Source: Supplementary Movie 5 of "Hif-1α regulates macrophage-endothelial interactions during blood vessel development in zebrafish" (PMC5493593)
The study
The authors made zebrafish lacking both hif-1α genes (hif-1aa;hif-1ab double mutants, called hif-1α mutants) and film living embryos to test what this low-oxygen-response transcription factor does in blood vessel development and in macrophages.

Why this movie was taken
It looks at the dorsal longitudinal anastomotic vessel (DLAV), a paired vessel along the back of the trunk, in one hif-1α mutant, for comparison with a wild-type embryo filmed in the same view. Endothelial cells are green (kdrl:EGFP); macrophages, if in the field, would be red (mpeg:mCherry). The anaesthetised embryo, mounted in agarose, is seen from the dorsal side in a single panel. The two horizontal green structures are the two longitudinal vessels. Each frame is a maximum projection of a confocal stack. Filming starts at 30 hours post fertilization. The methods give 30 min between time points for up to about 16 h, but the file's frame count does not clearly fit this, so the interval is uncertain. No clock or scale bar is visible in the frames provided.

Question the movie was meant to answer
In a hif-1α mutant, how do the endothelial cells of the two vessels behave over time, do they sprout or connect, and are macrophages seen near them?

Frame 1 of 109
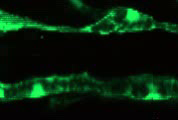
The endothelial cells here form the paired DLAV, the left and right vessels running along the back of the trunk above the neural tube. In zebrafish generally, intersegmental sprouts climb from the dorsal aorta, and their tip cells branch toward head and tail, meet their neighbours and fuse into one vessel per side. The cells then open a lumen, often from local pockets where tip cells touch (PMC8380458), and later the two sides connect into a plexus (PMC8977097). Hif-1α promotes angiogenic signalling such as VEGF, and macrophages are known to help endothelial tips meet and fuse. This embryo lacks Hif-1α, so the movie asks whether sprouting and connection still proceed, and whether macrophages attend them.

At 30 hpf, both vessels are already continuous along the field, so this mutant can assemble a DLAV. Their maturity differs: one is a fairly even tube, with kdrl:EGFP-labelled walls flanking a dimmer interior, probably lumen, and a rounder dark compartment near one end. The other narrows to a thin cord between wider regions, one enclosing dark compartments that may be unmerged lumen or vacuole-like spaces. The brightest swellings are probably endothelial cell bodies around nuclei, where cytosol is thickest. Faint structures approach both vessels obliquely from their outer sides, one toward the less mature vessel's wide region; they are probably intersegmental vessels seen largely out of focus. No endothelial bridge crosses the midline; only a tiny point projects inward from the more even vessel. No mpeg:mCherry-positive macrophage is evident.

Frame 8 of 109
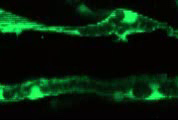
Endothelial cells of the less mature vessel are remodelling from a chain of compartments toward an open tube while starting to probe the midline. The bright partition between its dark compartments is now mostly broken up, and a thin-walled, dim-centred stretch has extended into part of the former cord. This supports lumen spaces merging and spreading, perhaps pushed by blood pressure or by cell rearrangement, though flow is not visible here.

On the midline-facing side of the same vessel, a cell has put out a short protrusion with a forked end, and a small spike has appeared farther along. These look like actin-driven exploratory filopodia or an early sprout, so losing Hif-1α does not abolish protrusive activity in this embryo. On the more even vessel, the earlier inward point has flattened away, as expected of an unstabilised protrusion, and its walls run more smoothly. Nothing bridges the midline, and no mpeg:mCherry-positive macrophage attends the new protrusion. The change arrives as a single step, so its speed cannot be resolved.

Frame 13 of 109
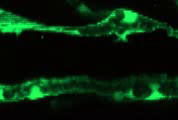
The endothelial cells show no resolvable change over this interval. The forked protrusion still points toward the midline with the same shape, the small spike farther along is neither longer nor shorter, and the thin cord next to the newly opened stretch has not hollowed further. No cell bridges the two vessels, and no mpeg:mCherry-positive macrophage has appeared.

This stillness probably says little about the cells. Endothelial filopodia in zebrafish typically extend and retract within minutes, so a fork that keeps even its fine outline is more likely one time point held over several frames than a protrusion that has stabilised. That would also fit the earlier abrupt step in lumen shape and sprouting. The interval therefore cannot be taken as evidence that losing Hif-1α stalls sprouting or lumen opening; the next real step will show whether the fork advances or retracts.

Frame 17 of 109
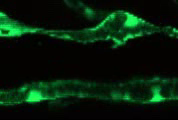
The endothelial cells of the less mature vessel continue to open lumen into their remaining cord while reshaping their contacts with the midline. Where the cord was nearly solid beside the hollow stretch, its two kdrl:EGFP-labelled walls have now parted around a dim interior, and a small dark pocket has appeared in the broad bright region beyond it. A short tight segment still lies between them, so the two spaces are not visibly joined. The pocket may be new lumen or a vacuole.

The small spike has retracted, while the fork has lost its compact two-pronged shape and now ends in one slanted prong, reaching at most slightly farther inward. This turnover is typical of exploratory protrusions that find no partner. The more even vessel has lost a bright partition at one end, suggesting a smoother tube there. No bridge forms and no mpeg:mCherry-positive macrophage appears. All of this arrived in one step and then held, supporting the idea of repeated time points.

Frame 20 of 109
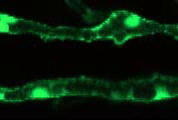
The endothelial cells of the less mature vessel have now opened nearly all of their tight segment: the cord is about twice as wide as one step earlier, and a dim interior runs from the bright cell mass at one end of the field toward the wide region. Where the two meet, faint kdrl:EGFP-labelled edges still enclose a small dim compartment, so the lumen may not be fully continuous; these could be a remaining membrane partition or overlapping cell borders. The constriction beyond the wide region has also broadened. Cytoplasm that filled the junction now sits in a compact, sharp-edged mass at the end, consistent with cells thinning around an expanding lumen, probably under blood pressure, with some cell rearrangement. The earlier dark pocket is no longer distinct and may have joined this space.

The slanted prong has retracted, leaving a rounded, dim-centred outpocketing, perhaps lumen entering the sprout's base. A new short spike has formed beside the newly opened segment, and the other vessel shows only small midline-facing points. Thus probing continues without Hif-1α, but no bridge forms and no mpeg:mCherry-positive macrophage is evident.

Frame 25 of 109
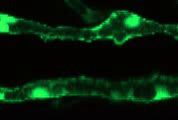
The endothelial cells show no resolvable change here. The rounded outpocketing keeps its outline, the short spike beside the newly opened segment neither extends nor retracts, and the small midline-facing points on the other vessel stay put. Because even these fine protrusions are unchanged, this is most likely the same time point held again, so it does not show that the sprout base has stabilised or that growth has paused without Hif-1α.

For the same reason, the faint kdrl:EGFP-labelled edges where the narrow segment meets the wide region cannot be called a lasting partition. No endothelial bridge crosses the midline, and no mpeg:mCherry-positive macrophage is evident.

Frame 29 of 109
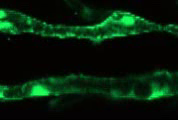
The endothelial cells keep remodelling their walls without committing to a midline sprout. The less mature vessel has lost its rounded, dim-centred outpocketing, and its wall there is now nearly straight. A smaller, blunt, soft-edged protrusion points inward nearer the narrow segment; it could be a new one or the old one shifted along the wall. The short spike has gone too. My suggestion that lumen was entering a sprout base therefore weakens, since a transient wall bulge fits as well.

At the end of this vessel, the compact bright mass now appears as two separate bodies beside a widened, dim-centred region. Cell rearrangement around expanding lumen is likely; division is possible, but no mitotic figure is visible. The vessel's interior carries more kdrl:EGFP signal, perhaps from overlying wall, so lumen continuity remains uncertain, and its far constriction looks tighter.

On the other vessel, a small inward point has given way to a broader arched bulge. No bridge forms, and no mpeg:mCherry-positive macrophage is evident.

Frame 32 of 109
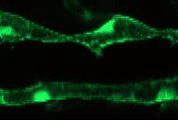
The endothelial cells of the less mature vessel are now building a more substantial midline sprout: the blunt protrusion has lengthened into a broad-based cone with a flared tip, and a small dim compartment sits at its base. The vessel wall is drawn out with it, so this is more than a lone filopodium. The compartment could be lumen entering the sprout or a gap between overlapping cells.

Opposite the sprout, a bright wedge now lies against the outer wall, whereas the bright cell body had sat deeper in the wide region. Probably that endothelial cell moved or reshaped along the wall, though one step cannot prove its identity. The stretch beside the sprout, previously open, has pinched to a thin neck, so lumen gained here is reversible; low pressure or cell rearrangement could explain it. A small second projection has appeared near the far constriction.

On the other vessel, the arched bulge has flattened. No bridge forms, and no mpeg:mCherry-positive macrophage accompanies the sprout.

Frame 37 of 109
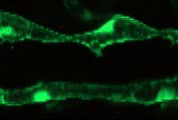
The endothelial cells show no resolvable change over this interval. The midline sprout keeps its broad base, flared tip and small basal compartment, the bright wedge-shaped cell body stays against the outer wall opposite it, and the neck beside the sprout is neither tighter nor more open. The second projection near the far constriction is also unchanged. Slight differences in the fainter wall of the other vessel are no larger than compression flicker.

Because even the sprout's fine tip holds its outline, this is most likely the same time point repeated, so it cannot show whether the sprout has stabilised or the neck has stayed closed. The sprout still ends well short of the opposite vessel, which sends out no clear matching protrusion. No bridge forms, and no mpeg:mCherry-positive macrophage is evident near the tip.

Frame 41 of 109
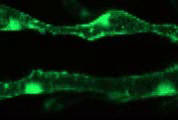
The endothelial cells of the less mature vessel have withdrawn their midline sprout instead of extending it. The flared tip is gone, leaving a blunt, V-shaped wall bulge around a dim compartment that now looks larger. The sprout's broad base therefore did not commit it to growth. Lumen pressure filling the former base, or cells drawing back the tip while the wall relaxes more slowly, could both explain the shape.

The neck beside it has reopened, with its kdrl:EGFP-labelled walls again separated by a dim gap, supporting reversible lumen opening. Toward the end of the field, a bright cell body lies closer to this neck, against the trend of the general tissue drift, so that cell has probably moved along the vessel.

On the other vessel, the midline-facing wall has risen into a beaded shoulder with tiny points, suggesting junctional or protrusive remodelling. No bridge forms, and no mpeg:mCherry-positive macrophage is evident. The change again came in one step.

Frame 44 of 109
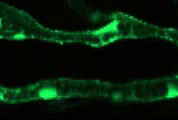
The endothelial cells of the less mature vessel are widening their tube rather than sprouting. The reopened neck is now a longer, even channel between parallel kdrl:EGFP-labelled walls. Toward the end of the field it flares into a broad, dim-centred region, where a thin bright body lies flat against the midline-facing wall. If this is the rounder cell body seen earlier, expanding lumen has probably pressed it aside, although tissue drift leaves its identity uncertain.

The V-shaped bulge has not sprouted again. Its base is now divided by a bright strand around an oval compartment, and another fine partition crosses the wide region, so lumen continuity there remains doubtful; these may be cell junctions or overlapping cell edges. The wedge-shaped cell has stretched along the outer wall toward the neck.

On the other vessel, the beaded shoulder has smoothed, so it was transient. Only a tiny midline-facing point remains on the neck, with no bridge and no evident mpeg:mCherry-positive macrophage.

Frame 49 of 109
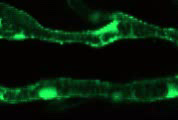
The endothelial cells show no resolvable change over this interval. In the less mature vessel, the channel through the former neck stays equally wide, the bright strand still divides the base of the old bulge around its oval compartment, and the wedge-shaped cell keeps its stretched outline along the outer wall. Even the tiny midline-facing point on the neck, which a living filopodium would be expected to reshape quickly, is the same, so this is most likely one time point held again.

The persistence of the strand and of the fine partition in the wide region therefore does not show that they are stable junctions, nor does the open channel show that lumen has been secured. Faint changes in texture along the other vessel's wall are no larger than compression flicker. No bridge crosses the midline, and no mpeg:mCherry-positive macrophage is evident.

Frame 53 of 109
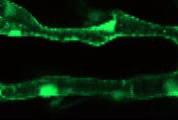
The endothelial cells of the less mature vessel have cleared the internal edges that divided their tube, so the bulge, neck and wide region now look more like one open lumen. The bright strand around the oval compartment and the fine partition in the wide region are both gone, leaving a smooth-walled outpocketing. Merging lumen spaces or sliding of overlapping cell edges could explain this, and it supports my caution about calling them stable junctions. The wedge-shaped cell has drawn into a sharper triangle, with a thin strand running to the outer wall, and still narrows the passage.

The tiny point on the neck has retracted, and a flat thickening lies along the wall nearby. In the flared end, another cell body has come into view against the outer wall.

The other vessel shows a sharper cross-partition and a ring-like compartment at one end, so even the more regular tube is still rearranging. No bridge forms, and no mpeg:mCherry-positive macrophage is evident. The change came in one step, then held.

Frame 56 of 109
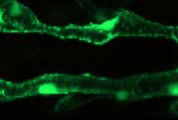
The endothelial cells of the less mature vessel are beginning to narrow their tube again. The channel has lost about a quarter of its width, most clearly where it meets the flared end, so the wide lumen of the previous step was not held. The wedge-shaped cell has become a smoother, slanted spindle, and fine edges again enclose a dim compartment in the bulge beneath it, so the single open lumen was temporary, or its edges had been hidden. The bright body on the flared end's midline-facing wall has left, having moved or flattened.

In the more regular vessel, the cross-partition is gone and the ring-like compartment at one end has opened, leaving only a curved bright edge, although a rounded dim space farther along is still faintly outlined. Merging lumen, sliding cell borders or a change in focus would explain this. On its outer side, the faint oblique structure present since the start now shows paired kdrl:EGFP-labelled edges, as expected of an intersegmental vessel brought into clearer view by drift or focus. A small bright thickening on the midline-facing wall does not project as a sprout. No bridge forms, and no mpeg:mCherry-positive macrophage is evident.

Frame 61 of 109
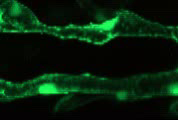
The endothelial cells show no resolvable change over this interval. In the less mature vessel, the slanted spindle-shaped cell stays against the outer wall and the fine edges still enclose the dim compartment in the bulge beneath it. In the other vessel, the small thickening on the midline-facing wall neither grows nor flattens. This is most likely one time point held again, so the compartment's persistence does not show a stable partition. The oblique edges of the probable intersegmental vessel look slightly crisper, but only within compression differences.

The held view does show that, at the end of the field beyond the wide region, a kdrl:EGFP-labelled edge of the less mature vessel slants toward the midline while the opposite vessel's wall rises toward it. These could be the bases of facing sprouts or simply bends in the vessels, and a wide gap still separates them. No bridge forms, and no mpeg:mCherry-positive macrophage is evident.

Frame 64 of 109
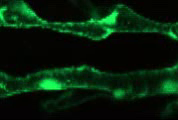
The endothelial cells of the more regular vessel are now the ones pushing toward the midline, raising a blunt, peaked bulge where the small thickening lay. The tube is wider there, so the wall itself has lifted. Local lumen expansion or early sprouting could do this, and similar bulges here have flattened again. A tiny ring beside a bright cell body on its outer wall may be a vacuole or membrane fold. The probable intersegmental vessel's paired edges now reach farther outward, perhaps only from a change in depth.

In the less mature vessel, the narrow neck has tightened while its midline bulge has smoothed. The spindle-shaped cell is again a sharp triangle, so it is changing shape back and forth rather than steadily flattening. The flared end's cell body has spread along the outer wall toward the neck.

At the far end, the edge slanting inward has thickened, and the opposite wall is brighter, but the gap remains. No bridge or mpeg:mCherry-positive macrophage is evident. The change came in one step, then held.

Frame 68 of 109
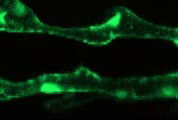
The endothelial cells of the more regular vessel have sharpened their midline bulge into a narrower dome. Its kdrl:EGFP-labelled wall has risen relative to the tissue drift, and its centre is dim, so the whole wall is being drawn out, perhaps with lumen, rather than a single filopodium extending. This is the clearest midline-directed protrusion on this vessel so far. It roughly faces the rounded bulge on the other vessel, but similar bulges here have withdrawn, so it may not be a committed sprout.

In the less mature vessel, the triangular cell now lies more along the outer wall, and the thick signal on the opposite wall has thinned to a small inward spike. The passage between them has widened, though the neck stays narrow. The flared end's cell body is compact again, so its spreading was reversible.

At the far end, the opposite wall has dropped back slightly, weakening the idea of facing sprouts there. No bridge forms, and no mpeg:mCherry-positive macrophage is evident.

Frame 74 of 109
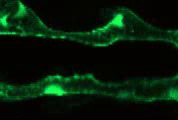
The endothelial cells of the more regular vessel have let their midline dome collapse, so the clearest protrusion from this side was not a committed sprout either. Its peak and dim centre are gone, replaced by a broad, low shoulder beaded with small kdrl:EGFP-labelled points. The drop exceeds the tissue drift. Loss of local lumen pressure or cell edges shifting along the wall could explain it, and the points may be fresh probing or folds in a relaxing wall.

In the less mature vessel, the small inward spike has retracted, leaving a smooth wall opposite the triangular cell, which is now blockier with a notched end. The flared end's cell body has drawn out into a taper along the outer wall. The neck remains narrow.

The probable intersegmental vessel's edges have nearly faded, supporting a change in depth rather than growth. With both sides withdrawn, no bridge forms, and no mpeg:mCherry-positive macrophage is evident. The change came in one step.

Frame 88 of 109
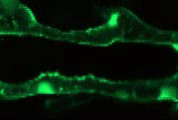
The endothelial cells of the less mature vessel have reopened the narrow neck: it stayed tight through the first of two steps, then its kdrl:EGFP-labelled walls parted around a dim channel. Repeated closing and opening here suggests a lumen not yet stabilised, perhaps by low or variable pressure. The triangular cell first became blocky, then slimmed to an upright body with a tail along the outer wall, while the midline bulge opposite grew shallower. The flared end's two compact bodies have given way to a thin bright strip along its outer wall, so these cells probably flattened or moved out of view.

On the more regular vessel, a cell body has become rounder and taller, bulging into the lumen. The midline-facing wall smoothed, then beaded again with only tiny points, supporting edge remodelling more than a committed sprout. The probable intersegmental vessel is faintly visible again, as expected from changing depth.

A bright body has appeared on the less mature vessel's midline-facing wall at the far end, partly through tissue drift. No complete bridge is visible, and no mpeg:mCherry-positive macrophage is evident.

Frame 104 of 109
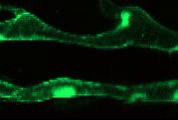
The endothelial cells end up with flatter, smoother walls, still without a midline sprout that crosses. In the more regular vessel, the rounded cell body has spread lengthwise along the outer wall; it remains one body, so flattening into the lining fits better than division. The beaded midline-facing wall smoothed, raised one small point, then lost it and settled into a low, smooth dome, another brief probe that was not stabilised. Farther along, the small cell body on its outer wall has become a hooked ridge reaching into the tube, so cells there are still rearranging.

In the less mature vessel, the neck stayed about as wide as after its reopening through all three steps, keeping a slim dim channel between its kdrl:EGFP-labelled walls. This is the longest it has held one calibre since it first narrowed, though it is still narrower than at its widest. The triangular cell is again upright and compact, and the bulge opposite stays shallow. At the flared end, the wall now splits into two strands around a dark gap, perhaps where an intersegmental vessel joins, though changing depth could reveal it. At the far end, a tiny inward spike appeared beside the bright body and is still present after the last step, carried along with the tissue drift, while the body itself has mostly left the field. No bridge forms, and no mpeg:mCherry-positive macrophage is evident.

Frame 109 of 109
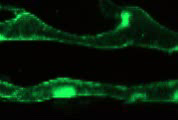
The endothelial cells show no resolvable change over this final interval. The slim channel through the neck, the upright compact cell body, the split wall at the flared end and the low dome over the spread cell body all persist. Even the tiny inward spike on the less mature vessel's far end keeps its outline, so this is most likely the last time point held rather than vessels that have settled.

Over the whole movie, this mutant's endothelial cells kept both DLAV vessels continuous, opened lumen in the cord and repeatedly changed its calibre, and sent sprouts and bulges toward the midline. All the larger ones withdrew, and only that tiny spike remains. Losing Hif-1α therefore did not abolish protrusion here, but no bridge linked the two sides and no mpeg:mCherry-positive macrophage was evident. That fits a shortage of stabilising signals, perhaps including missing macrophage help. Timing is another possibility, because in zebrafish the two sides are described as connecting mostly after the DLAV is fully lumenised at about 48 hpf (PMC8977097), and this movie probably ends well before that.

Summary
The paired DLAV vessels are endothelial tubes along the back, whose cells rearrange around lumen and probe the midline for connections. Changes fell in 17 single steps about six frames apart, so the file holds 18 time points. At 30 min each, that is roughly 30 to 38.5 hpf, but the interval is unconfirmed.

At frame 1 both vessels were already continuous, one fairly open, the other partly a thin cord. By frames 17–20 the endothelial cells had opened most of that cord. Its neck pinched at frame 32, was widest at frames 50–55, narrowed progressively from frame 56 to about 85, and then partly widened from frame 86 and held that calibre to the end. Internal partitions also came and went.

Both vessels probed the midline: the less mature one raised a fork (frame 8) and a cone-shaped sprout reaching roughly a third of the way across (frame 32, withdrawn by 38), and the other a dome (frame 68, collapsed by 74). By frame 109 the walls were mostly smooth and still unlinked, with one tiny spike left.

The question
The movie answers this partly. The mutant's endothelial cells did sprout: frames 8, 32 and 68 show the clearest midline-directed protrusions, and frames 29, 41 and 74 show withdrawal. No bridge connected the two vessels at any time point, and frame 109 still shows a clear gap. No mpeg:mCherry-positive macrophage was evident in the field.

In the study's wild-type dorsal movie, macrophages lie between the vessels at nearly every time point. A thin sprout there lengthens, withdraws once, then regrows beside a macrophage and appears to reach the other vessel within a similar number of steps; thicker links follow. Withdrawal alone is therefore not peculiar to the mutant; what differs is that nothing regrows and lasts. The study's lateral mutant movie does show macrophages passing, so mutants do not lack them altogether.

Losing Hif-1α therefore did not abolish protrusion or lumen formation in this embryo. The contrast fits failed stabilisation without macrophage help, but one embryo of each kind cannot prove it. The two sides are described as connecting mostly after about 48 hpf (PMC8977097), so delay is possible. With one narrow field and widely spaced time points, a brief contact or passing macrophage could be missed.

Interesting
Most clear spikes and bulges faced the midline, few faced outward. A midline attractant, or outer walls held by intersegmental vessels, could explain this. I am moderately sure of the bias and unsure of the cause. Counting protrusions by direction in many embryos, with faster imaging and VEGF inhibition, would test it.

The neck went through two rounds of narrowing and widening (narrow at 32, wide at 50–55, narrow by 80–85, wider from 86), which could mean unsteady pressure or junctions still rearranging. I am fairly sure of the calibre change, less of complete closure. Imaging labelled red blood cells with a junction reporter, and briefly stopping the heart, would separate these.

One cell body on the less mature vessel's outer wall went from round (frame 25) to wedge (32–44), triangle (64) and upright (109), beside a faint probable intersegmental vessel visible from the start. It may be remodelling a branch point or responding to flow. I am fairly sure of the shapes, less of its identity, because it shifted along the wall between frames 29 and 32. Mosaic labelling and nuclear tracking would test this.

